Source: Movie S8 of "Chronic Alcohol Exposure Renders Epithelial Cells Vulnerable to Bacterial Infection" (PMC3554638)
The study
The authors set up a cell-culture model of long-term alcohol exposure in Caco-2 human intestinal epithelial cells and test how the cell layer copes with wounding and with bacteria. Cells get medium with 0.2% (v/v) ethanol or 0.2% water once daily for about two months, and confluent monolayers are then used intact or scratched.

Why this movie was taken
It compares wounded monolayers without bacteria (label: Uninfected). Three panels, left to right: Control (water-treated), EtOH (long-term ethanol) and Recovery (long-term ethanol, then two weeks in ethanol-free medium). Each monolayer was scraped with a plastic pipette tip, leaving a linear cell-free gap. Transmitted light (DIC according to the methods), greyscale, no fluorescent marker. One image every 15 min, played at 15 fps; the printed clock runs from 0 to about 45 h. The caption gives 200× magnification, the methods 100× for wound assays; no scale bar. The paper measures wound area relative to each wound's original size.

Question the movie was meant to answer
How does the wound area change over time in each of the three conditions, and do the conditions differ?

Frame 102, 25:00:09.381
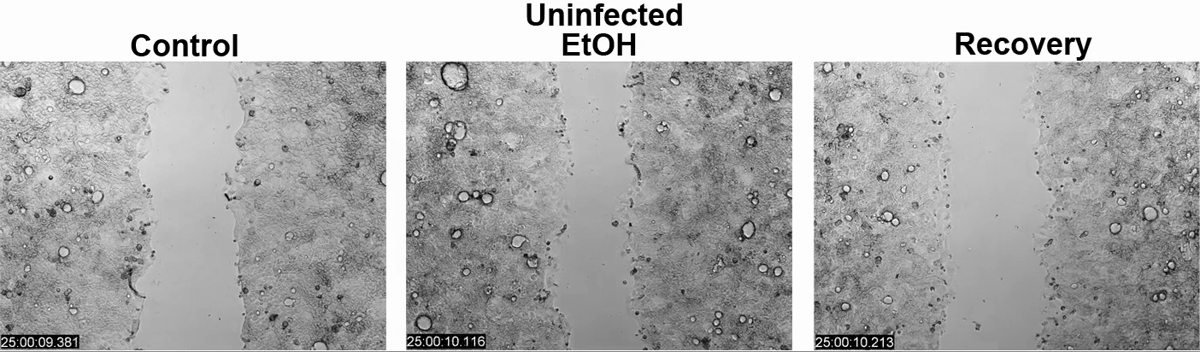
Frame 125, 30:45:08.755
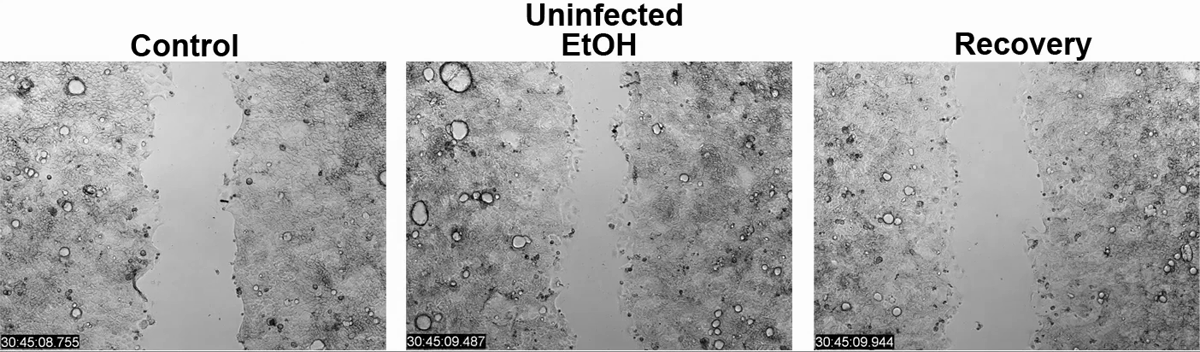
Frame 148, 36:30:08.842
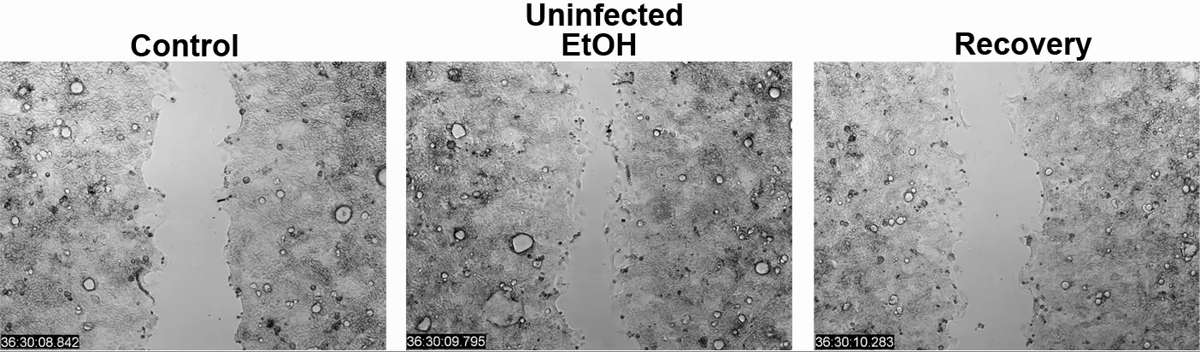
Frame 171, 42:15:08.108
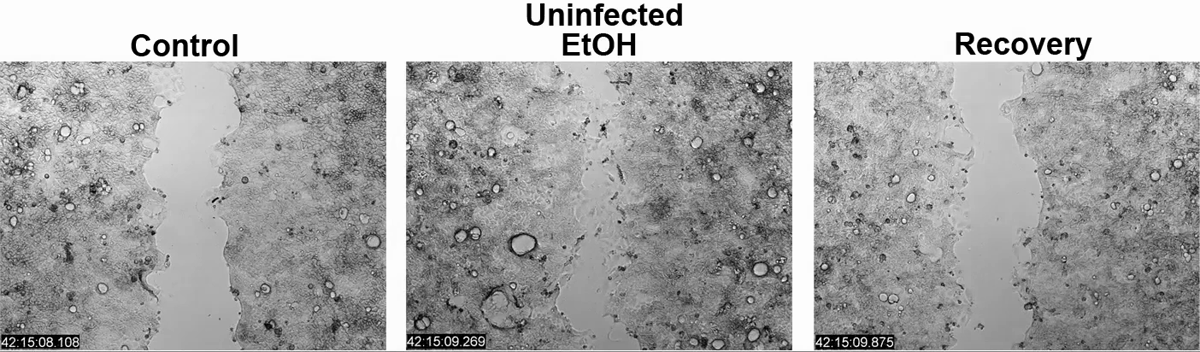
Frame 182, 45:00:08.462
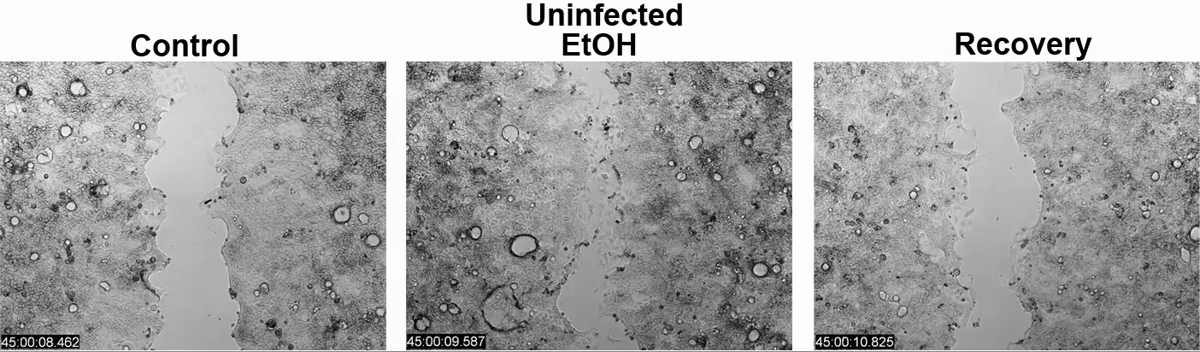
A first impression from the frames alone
A Control swelling with a small dark inclusion deflates and re-inflates at the same place. A round swelling with one small central dark dot is seen at frames 135-150. It shrinks through frames 156-171, then a large swelling with a central dot is back at the same spot at frames 176-182. Inference: the same cavity probably refilled, its walls having survived deflation, rather than a new cell dying there. The dot may be a trapped cell fragment or a cell attached to one wall. This occurs without ethanol, so cycling is not an ethanol-only behaviour.

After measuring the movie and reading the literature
Blister refills around an old debris speck
In an alcohol-free sheet of intestinal cells, one small round swelling shrank to about a third of its area and grew back at the same spot, while the dark dot "inside" it was a speck that had appeared there about 30 hours earlier.

Confluent intestinal cell sheets can trap fluid in small blisters. The first reader proposed that one such body, in the ethanol-free Control sheet, deflated and refilled around a dark inclusion. The cycle is real; the account of the dot needs changing. No dye, membrane label or z-stack exists, so what fills the body and where it drains are untested.

The body was outlined in every frame from 134 to 182. Its area rises to about 182 px2 in 45 min, holds near 185, falls to 63 by frame 171, then returns to 161-177 within an hour. The ring is visible in 49 of 49 frames, so over this interval it is one cavity that partly empties. Steady sharpness, and a neighbour that grows meanwhile, argue against focus or a field-wide change.

The dot is neither optical nor new. Movie S1 is the same recording at higher resolution. In it a blurred object appears at frame 6, sharpens into dark pieces, and can be followed on the sheet from about frame 15 to 160. It is about 30 h older than the large swelling. I infer settled debris or a dead-cell remnant. Whether it lies on the roof or inside cannot be told: its contrast does not follow blister size.

An earlier, smaller swelling rose around the speck at frame 87 and faded by about 100. No cavity was then visible until 133, when about three chambers appeared and merged. Survival of the walls therefore holds for the last cycle and is open for the earlier one.

How common is it? Of 23 real large tracks, 4 clearly shrink and refill: 1 of 4 Control, 2 of 15 EtOH, 1 of 4 Recovery. Half of the automatic calls were wrong, so this is a rough count from one recording. It supports the statement that cycling is not ethanol-only. Movie S2, the one independent movie usable here, shows merging and shrinking but no clear refill in three regions.

Two wider ideas failed. Fast filling and slow draining is not general: draining was slower in 12 of 29 bodies, filling in 16. Specks do not clearly seed blisters: Control and Recovery match chance at 4 px, EtOH is slightly above, and median distances are somewhat short in all panels.

The paper plots wound area and does not mention the bodies. Spontaneous dome volume changes are already described, as is lumen fusion. This is a well-tracked example of known behaviour. Labelled z-stacks with a luminal dye would settle the rest.

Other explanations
1. First body vanishes and an unrelated one forms: excluded for 134-182 (49 of 49 frames with ring), 0.04. For the step from swelling 1 (87-100) to swelling 2 (133) no cavity is visible, so a new cavity at the same spot is as likely as refilling, 0.5. 2. Dot is optics of a round body: rejected; neighbouring rings lack it and it exists without a ring, 0.02. 3. Dying cell ballooning, dot its nucleus: speck is about 30 h older than the large body, which forms from several chambers; no PI in this movie, 0.07. In S2 the three viewed blister regions are not PI-filled, though red spots lie beside them. 4. Focus, heat or medium drift: a neighbour at about (372,240) grows while this shrinks and sharpness is flat, 0.02. 5. Speck triggers blistering: not shown. Within 4 px of a speck: Control 0.19 vs random 0.22 (n=57), Recovery 0.20 vs 0.25 (n=60), but EtOH 0.31 vs 0.24 (SD 0.04, n=67) and median distances are shorter than random in all three panels (5.0-5.1 vs 6.3-7.0 px). A weak link is not excluded, 0.15. 6. Fluid exchange with neighbours: untested.

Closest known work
Nearest: PMC10329037 (passages opened): MDCK domes inflate by apico-basal pumping and fluctuate spontaneously in volume; same kind of behaviour, but MDCK, patterned low-adhesion footprints, larger engineered domes. PMC10690596 (passages opened): says untreated domes slowly swell or shrink, citing Latorre 2018 and Ishida-Ishihara 2020, which the search did not return and I did not read. PMC12238380 (passages opened): pressure-driven lumen fusion in MDCK cysts; resembles chamber merging. Left as new: only the setting (small bodies in a wounded Caco-2 sheet) and the speck as a fixed-place marker.

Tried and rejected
Fast filling with slow draining, claimed in my first version, was tested on the large bodies and failed: of 29 with both phases measured, draining was slower in 12, filling slower in 16, 1 tie (medians 4 frames rise, 3 fall); it describes this site only. Speck on the roof: dropped after the contrast test. Speck as trigger: not shown. The ring-template radius fit failed at the smallest states, replaced by a contour; the census and the asymmetry test still use template radii, so they are coarse. Automatic rebound calls were wrong in 4 of 8. Speck tracking failed before about frame 15; frames 6-10 rest on the pictures. S1 rejected as replicate: same clock, black rod and cells.

